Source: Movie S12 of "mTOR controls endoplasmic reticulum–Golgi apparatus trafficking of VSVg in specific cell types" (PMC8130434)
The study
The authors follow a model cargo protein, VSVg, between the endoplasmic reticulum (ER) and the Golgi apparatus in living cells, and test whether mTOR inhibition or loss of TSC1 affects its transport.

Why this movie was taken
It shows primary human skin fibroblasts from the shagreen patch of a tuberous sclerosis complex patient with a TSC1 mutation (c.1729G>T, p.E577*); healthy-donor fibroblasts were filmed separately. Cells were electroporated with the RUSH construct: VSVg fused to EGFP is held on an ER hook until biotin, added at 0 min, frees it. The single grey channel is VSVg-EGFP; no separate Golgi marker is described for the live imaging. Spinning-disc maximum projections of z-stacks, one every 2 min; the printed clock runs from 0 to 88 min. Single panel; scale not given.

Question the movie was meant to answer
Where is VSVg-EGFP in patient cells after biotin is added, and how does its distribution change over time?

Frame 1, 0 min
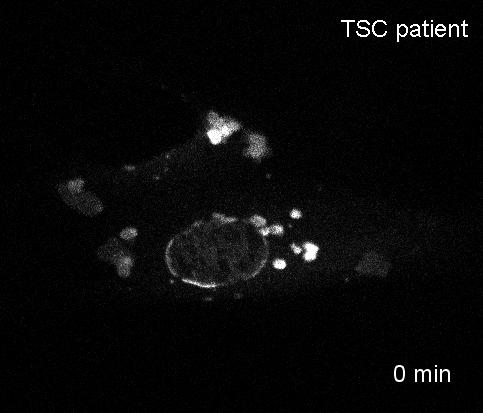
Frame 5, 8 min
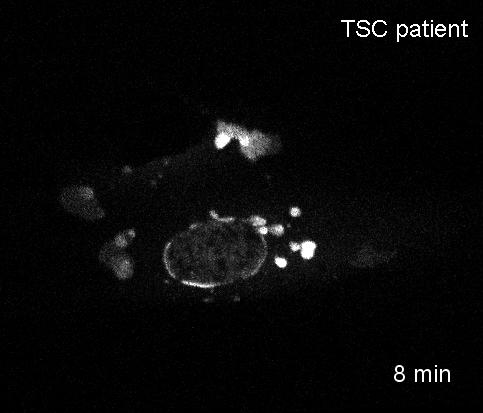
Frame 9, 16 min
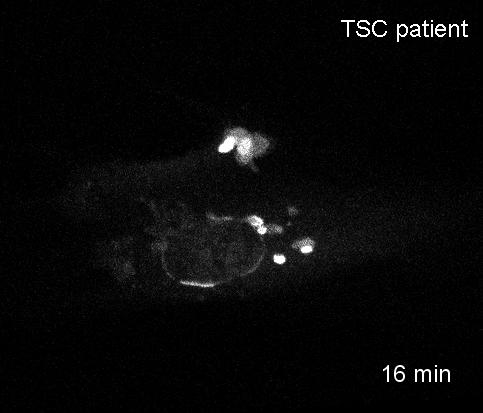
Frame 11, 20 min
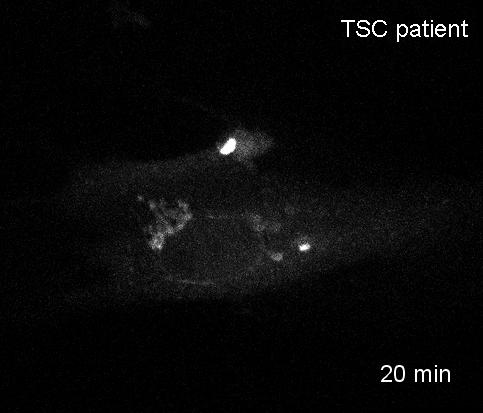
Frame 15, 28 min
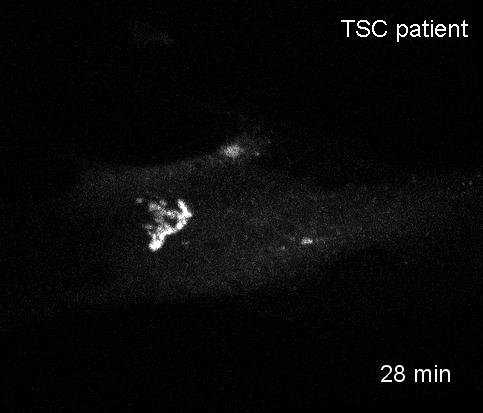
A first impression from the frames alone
Before release the cargo sits in discrete bodies and patches rather than in a visible ER network, and these dissolve into a cell-wide haze after biotin. Seen: at 0 min VSVg-EGFP is in the nuclear envelope, compact bodies and patches, while the reticular ER between them is almost dark. From about 10-20 min the bodies and patches fade while a haze rises across the cell body and extension and the Golgi begins to fill. Established: streptavidin is tetravalent and VSVg forms trimers, so hook and cargo can in principle cross-link. Inference: the retained cargo may be a cross-linked, ER-remodelling condensate (stacked sheets or whorls) that biotin dissolves, so that cargo spreads through the continuous ER before or while it is exported. Measured ER-to-Golgi timing would then include a dissolution step unrelated to COPII transport, which matters for comparing genotypes. Alternative: the stores are ordinary thick ER sheets and the network is only too dim to see.

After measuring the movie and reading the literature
Clumped cargo stores disperse as the Golgi fills
In 4 of 4 example fibroblasts the held cargo sits largely in bright clumps that disperse after biotin with a cell-specific delay, and the Golgi half-fills 0-4 minutes after the clumps have half gone; whether the dispersal sets that timing or export simply drains the clumps is untested.

What cannot be shown comes first. Nothing here identifies the bodies or proves that biotin dissolves them before export: there is no ER marker, hook image, FRAP, EM or export block. A haze that rises across the cell was found in 2 of 4 fibroblasts, so that half of the finding is not general.

In the patient cell the observation stands. About half the displayed VSVg-EGFP lies in bodies, patches and the nuclear rim before release, with dim, featureless cytoplasm between. After about 14 min the body fraction falls from 0.49 to 0.12 by 22 min, while haze and Golgi rise and the summed signal barely changes. Cargo is moved, not bleached. A network too dim to detect cannot be excluded.

The bodies are not specific to TSC. They appear in 3 of 3 other fibroblast movies measured (Ctrl, pLKO, shTSC1) and in Fig. 3 in untreated and INK128 cells; without biotin they are still pictured at 90 min. They were not evident in 0 of 4, that is none, of the other movies viewed. The authors reported them and set them aside because they vanish before cargo reaches the Golgi.

That statement does not fit 4 of 4 example cells: at 20% of the Golgi rise, 28-80% of the body fraction remains. Body loss and Golgi filling lie close together, with half-times of 20 and 22 min (patient), 58 and 62 (Ctrl), 34 and 34 (pLKO), 12 and 16 (shTSC1), and the first 10% of body loss precedes the 20% Golgi rise in 4 of 4. Fig. 5c agrees: the control still has its bodies at 30 min. In 2 of 2 pairs the TSC1-deficient cell is earlier in both events.

Two readings fit. Unlocking may set the pace: expression-dependent delay is known for RUSH in HeLa and attributed to limiting biotin. Or export may drain the stores; close timing is partly expected from conservation alone. The patient's haze, which takes most of the lost signal first, favours unlocking; the absence of any haze rise in pLKO and shTSC1 speaks against a separate dissolution step. Cross-linked or stacked ER has precedent but is untested here.

One chosen cell per condition cannot explain the population difference in Fig. 5. The useful next step is to time body loss in every recorded cell and ask whether genotype still shifts Golgi filling once aligned to it; a permeable biotin ester and a Sar1 block would separate unlocking from export.

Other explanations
(1) Bodies shrink because ordinary COPII export drains them (about 45% as main driver): for, haze does not rise in 2 of 4 cells and half-times coincide in pLKO; against, in the patient the haze fraction goes 0.44 to 0.74 while Golgi goes 0.02 to 0.14 between 12 and 22 min, though cargo en route in unresolved carriers would also count as haze. (2) Ordinary thick ER sheets with a network too dim to see (about 30%): for, labelled nuclear rim and dim signal between bodies; against, compact bodies far from the nucleus. Not excluded. (3) Large ER packaging buds, the authors' suggestion (about 10%): against, they are present under retention and fade in place. (4) Slow biotin entry or high hook load sets the lag: compatible with all of these, supported by checks in other cells. (5) Haze is plasma-membrane cargo: probably contributes late; at 16-18 min it precedes Golgi half-fill. (6) Focus, bleaching or rescaling: below 5%, from steady total and small shifts. Numbers 1, 4 (driver) and 2, 3 (identity) answer different questions.

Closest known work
Nearest opened: PMC11811055 (RudLOV; passages). RUSH VSVG in HeLa; 53% of cells peak at the Golgi within 20 min and high expressers tend to lag longer. Same: cell-specific delay in ER exit after biotin. Differs: lumenal KDEL hook, no store dispersal in the passages read. PMC12708715 (passages): the delay is attributed to limited biotin against abundant hook; a permeable ester gives prompt release. PMC3618057 (passages): cytosolic YFP plus multivalent lectin gives static OSER stacks seen as puncta; not acutely reversed. PMC2737311 (title and opening only): disputes GFP dimerisation as the cause of calnexin-induced OSER. PMC8130434 (source, read): bodies and their disappearance noted. Left as new: timing body loss against Golgi filling in four fibroblasts, the overlap that contradicts the source's statement, and the haze in two of them. UVR8-VSVG clusters are recalled only; the search did not return that paper.

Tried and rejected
Bleaching, rescaling, drift and focus: rejected. TSC-specific bodies: rejected, present in Ctrl and pLKO and untreated fibroblasts. General haze rise: rejected; flat in pLKO until it falls (7.4 to 7.8, then below 5), falling in shTSC1 (7.8 to 3.6), and in Ctrl modest and transient (5.4 to 8.4, then 5.0). Late total signal falls in Ctrl and pLKO, so conservation over the whole movie holds less well there than over the patient's first 30 min. Hidden reticulum: not detected, inconclusive. A first fixed-mask measure of Ctrl showed early body loss; this was movement, and per-frame segmentation gives 0.58-0.60 to about 38 min. Body fractions use one intensity threshold, which misses dim patches.

